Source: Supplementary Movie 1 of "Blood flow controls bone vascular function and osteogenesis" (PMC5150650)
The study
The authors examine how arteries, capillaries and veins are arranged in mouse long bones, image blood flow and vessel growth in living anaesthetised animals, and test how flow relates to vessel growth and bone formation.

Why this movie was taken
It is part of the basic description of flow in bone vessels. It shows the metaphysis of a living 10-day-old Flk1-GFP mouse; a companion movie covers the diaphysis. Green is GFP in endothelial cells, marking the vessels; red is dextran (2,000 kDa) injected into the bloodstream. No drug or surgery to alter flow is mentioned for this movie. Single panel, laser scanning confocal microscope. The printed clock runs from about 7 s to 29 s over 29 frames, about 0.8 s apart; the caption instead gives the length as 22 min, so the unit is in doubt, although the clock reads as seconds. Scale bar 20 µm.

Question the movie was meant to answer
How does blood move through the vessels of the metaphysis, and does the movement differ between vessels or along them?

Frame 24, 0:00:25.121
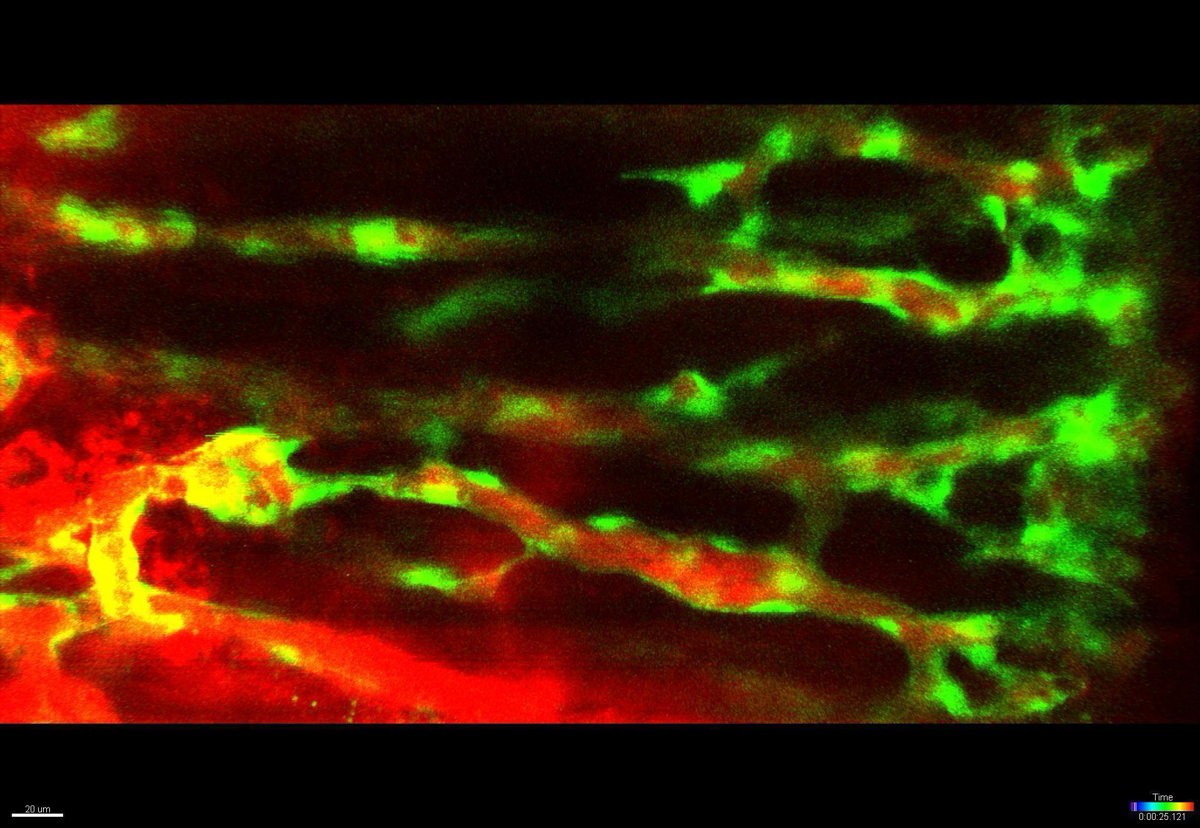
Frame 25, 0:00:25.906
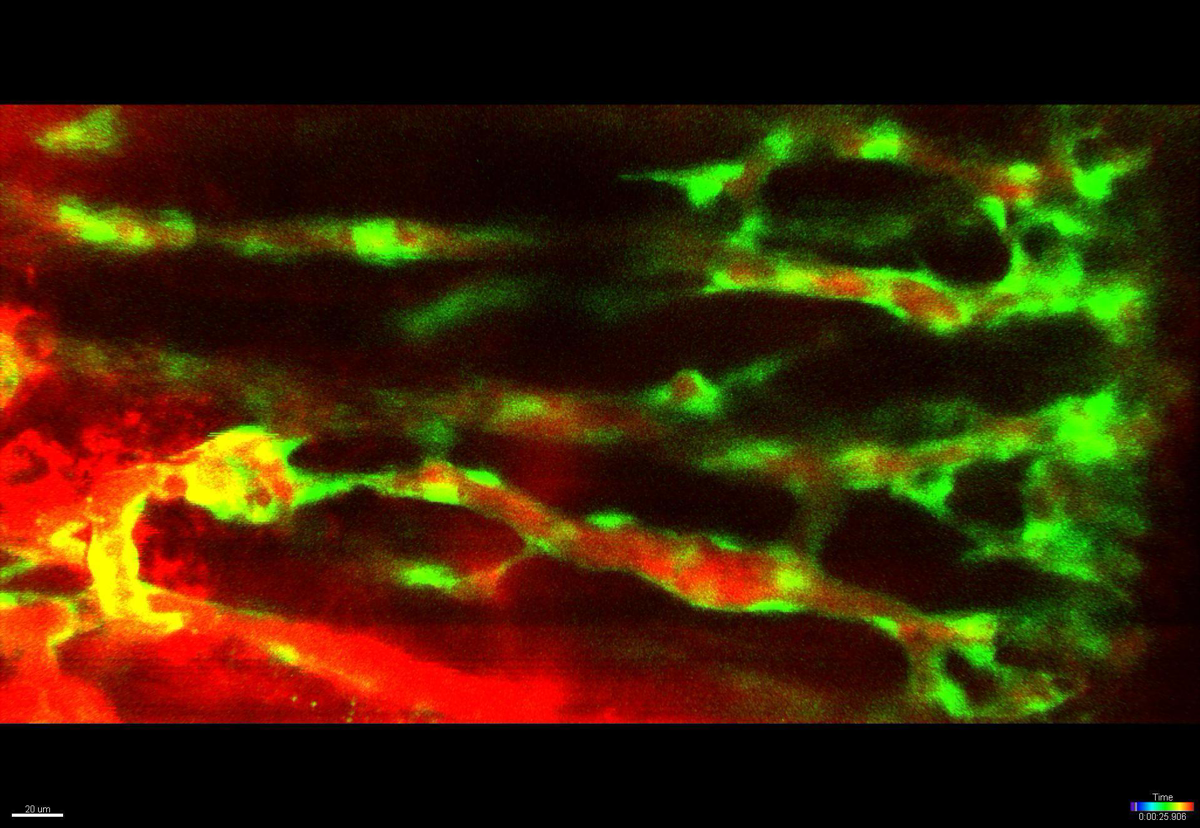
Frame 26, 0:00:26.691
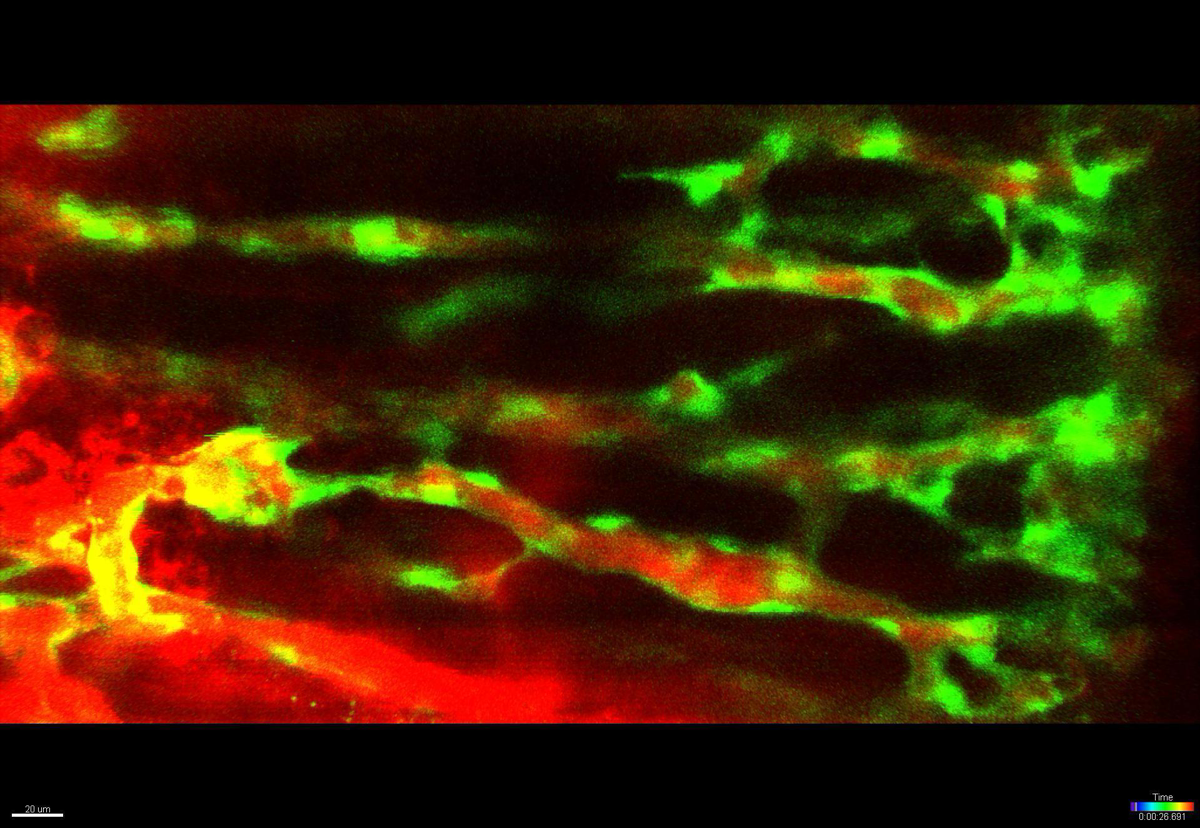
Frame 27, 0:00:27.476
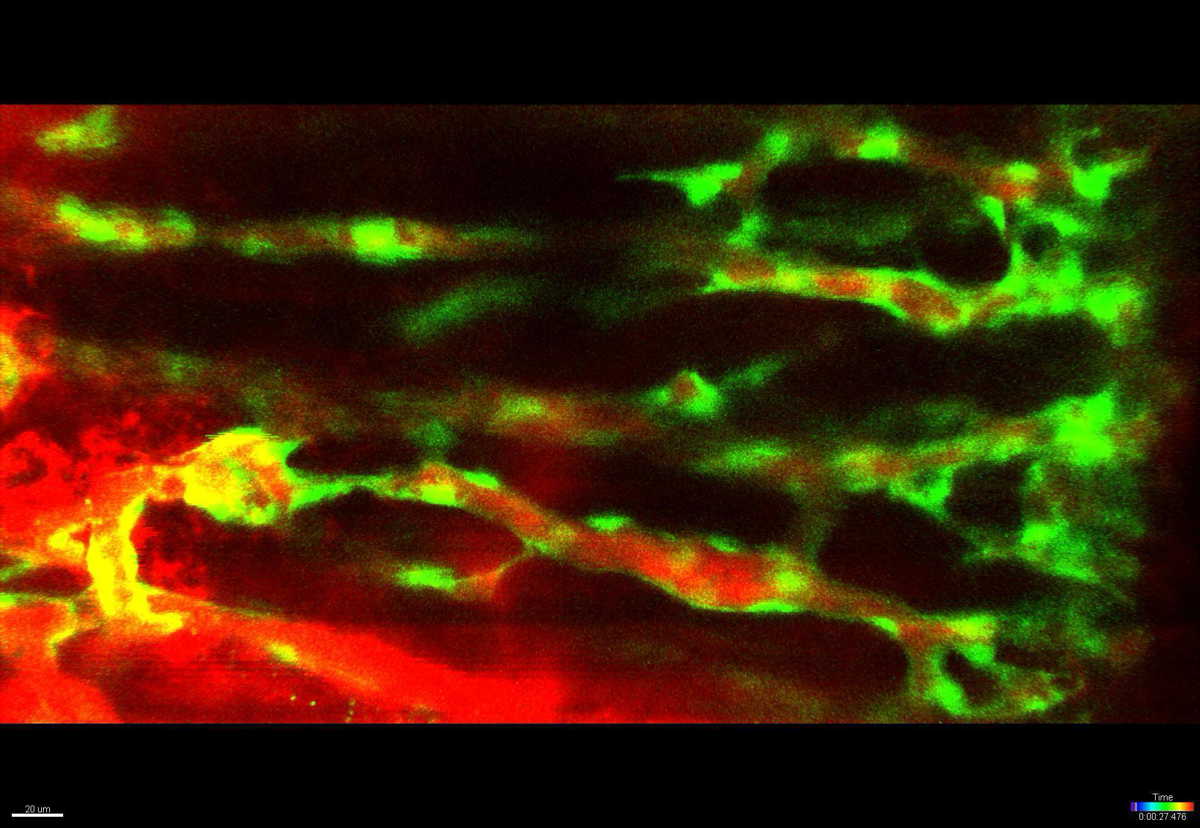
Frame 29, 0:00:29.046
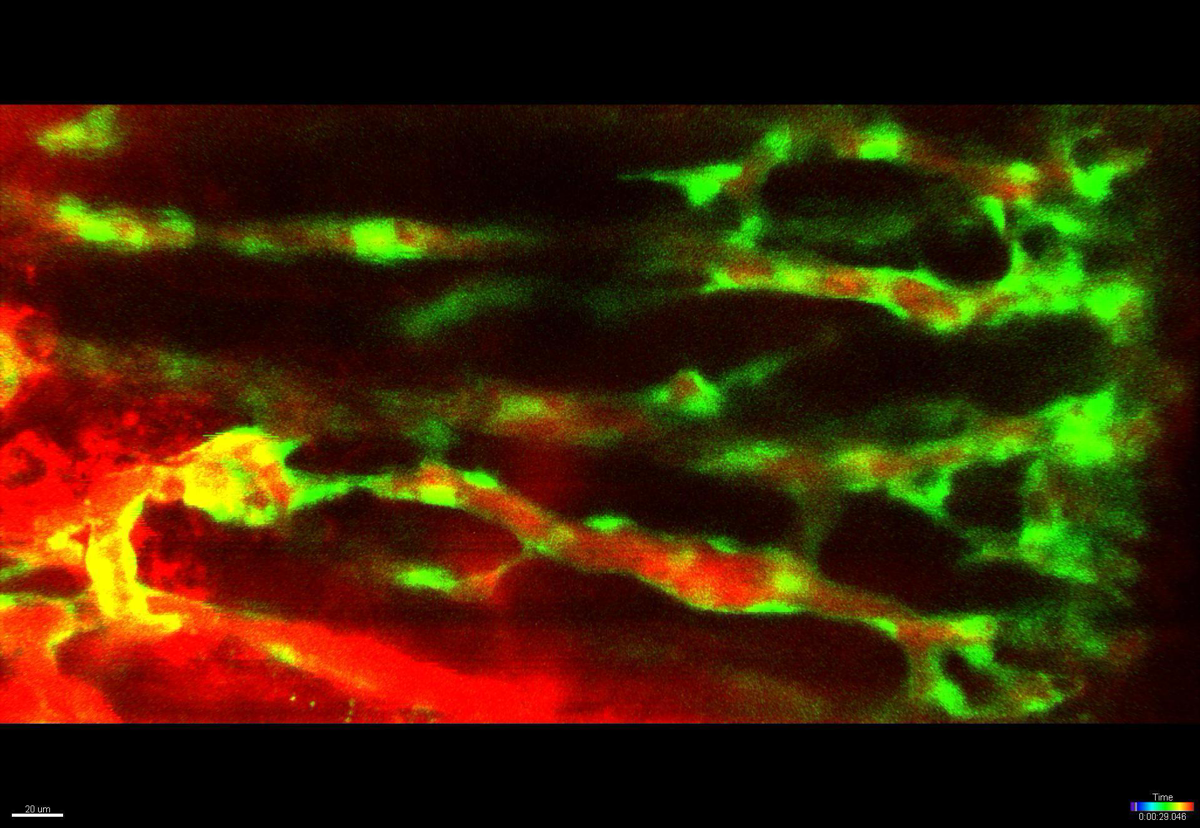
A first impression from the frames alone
Two blood streams converge within one continuous capillary lumen. Seen: a cell shadow in the narrow continuation runs away from the growth front, about 7 then 10 then 14 µm over successive tracked intervals, while shadows in the swollen part run toward the front. The wall moves by less than a micrometre. Inference: blood leaves at or near the junction, so a column that looks like one vessel is two hydraulic segments, and pressure at the front-side fork exceeds pressure at the junction. A rough balance from the noted calibres (21 and 11 µm) and speeds (about 10 and 9 µm/s), with a cross-branch I estimate at about 12 µm and round lumens assumed, predicts near 40 µm/s in the branch, or about 30 µm per frame. Its cells would cross the short branch in one or two frames, so failing to track any there does not exclude it as the outlet. The background describes no convergence inside a column, and it would put low or oscillating shear at a defined spot behind the front.

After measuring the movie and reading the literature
Blood reaches one capillary junction from both ends
In one capillary near the growing edge of a young mouse's bone, blood cells keep arriving at a side branch from one end while, for about three seconds, one tracked cell comes toward it from the other end, so blood probably leaves through that side branch.

The limits come first. This is one junction in one animal, and the opposed flow rests on one well-tracked cell. The direction of flow in the side branch could not be read, and no z-stack shows that the limbs share one lumen.

Red cells appear as dark shadows in dextran-filled plasma. In the widest metaphyseal column they run toward the growth front in all five time blocks, at about 15 µm/s upstream and 10 µm/s in the swollen part, far above shuffled controls. Beyond the cross-branch the column narrows to 11 µm. There, in frames 25-29, one shadow travels the other way in steps of 6.4, 9.9, 9.2 and 5.6 µm. Four-frame chains this strong occur in 0.4% of frame shuffles. The tissue moves by about a pixel and the calibre is steady. The observation is therefore real, though the cell slows near the junction instead of accelerating to 14 µm.

If this is one lumen, as its unbroken outline suggests, blood must then leave at or beside the junction. The first reader tracked no cell in the cross-branch. Averaged boxes find transient shadows there in 5 of 29 frames (13, 17, 19, 20, 29), while 13 shifted control paths give 2 in total. They stay about one frame, as the predicted fast transit requires. The branch carries cells; that it carries them away is inferred.

A permanent split into two hydraulic segments is not shown. Before frame 24 no time block in the continuation beats its null. A clump may even pass forward through the junction in frames 8-9, then appear to stall and return, but the forward chain does not pass its test (p = 0.056 to 0.156) and the stall is unproved. Reversal remains possible, not established.

Overlapping vessels, and slow flow caused by anaesthesia or exposure, remain open; the speeds here are far below the printed 0.98 mm/s for type H capillaries. Pressure and shear were not measured.

The paper gives scalar speeds and mean flow from columns to sinusoids, and neither text nor figures opened report convergence (supplement). The kind of event is known: slow zebrafish brain links often carry bi-directional flow, and healing calvarial vessels have variable flow. What is left is one instance of opposed inflows behind the front of developing long bone, not found in ten searches of open papers. Fast line scans of the three limbs, in several animals, would settle it.

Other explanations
1. Mismatch of different cells. Seen against: p = 0.006 and 0.004 for 3- and 4-frame chains; the method recovers the obvious swollen-part flow. For: one cell only; 2-frame chain p = 0.035 picks a different start. About 8%.
2. Two overlapping vessels, not one lumen. For: single plane, limbs of unequal brightness, no z-stack. Against: outlines unbroken. The clump that may cross in frames 8-9 is not significant, so it no longer counts much against this. About 12%.
3. Tissue movement. Against: about 1 px shifts against 14-25 px steps. Frames 11, 14, 22 and 25 are jittered, so single-frame readings there are weaker; frame 25 begins the backward chain, but the chain continues in frames 26-29. About 2%.
4. Reversal: flow in the continuation goes forward in frames 8-9, stalls, then goes back. For: areas match. Against: p = 0.056-0.156 and the stall pair failed the correlation test (c 0.36, null 0.46). About 40%; the remainder is unresolved or steady convergence.
5. Low flow from anaesthesia, exposure or cell clumping. For: about 10-15 µm/s here against the printed 0.98 mm/s for type H. Untested; bears on cause, not direction.

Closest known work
Nearest: PMC3419171 (opened), zebrafish midbrain: slow linking segments often carry bi-directional flow (14 of 20 before pruning). Same: slow links between supplies in an immature network. Differs: fish brain, linked to pruning. Left as new: one instance of opposed inflows at a junction just behind a mammalian bone growth front, with cell shadows in the likely outlet.
PMC11150404 (opened): Flk1-GFP calvarial repair, red-cell speeds highly variable, stationary flow in sprouts. Differs: adult injury; passages found describe no convergence or reversal.
PMC10519277 (opened): modelled stagnation point and shear cold spot at a bifurcation in rat angiogenic networks. Differs: simulation, not bone.
PMC8220266 (opened): modelled retinal plexus, no convergence found. PMC3795766, PMC6750893 (opened): no match for the words sought. PMC6680389 (title and abstract only): stagnation at a bifurcation and sprouting in vitro.
Two inflows meeting at a confluence is textbook microcirculation (established knowledge).

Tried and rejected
Forward chain from frame 8: not significant, so reversal was demoted from the headline. Stall in frames 10-15: block correlation below null, and the stall search picked another place. Backward flow before frame 25: 3-frame chain p = 0.066. Forward flow after frame 9: p = 0.736. Time-wise branch z-scores: ambiguous, background reached -5.7 in jittered frames 23 and 25; replaced by within-frame scores and shifted-path controls. Direction in the branch: unreadable. Calibre change: none beyond 0.4-0.5 µm. Single-cell tracking in the diaphysis movie: not achieved.

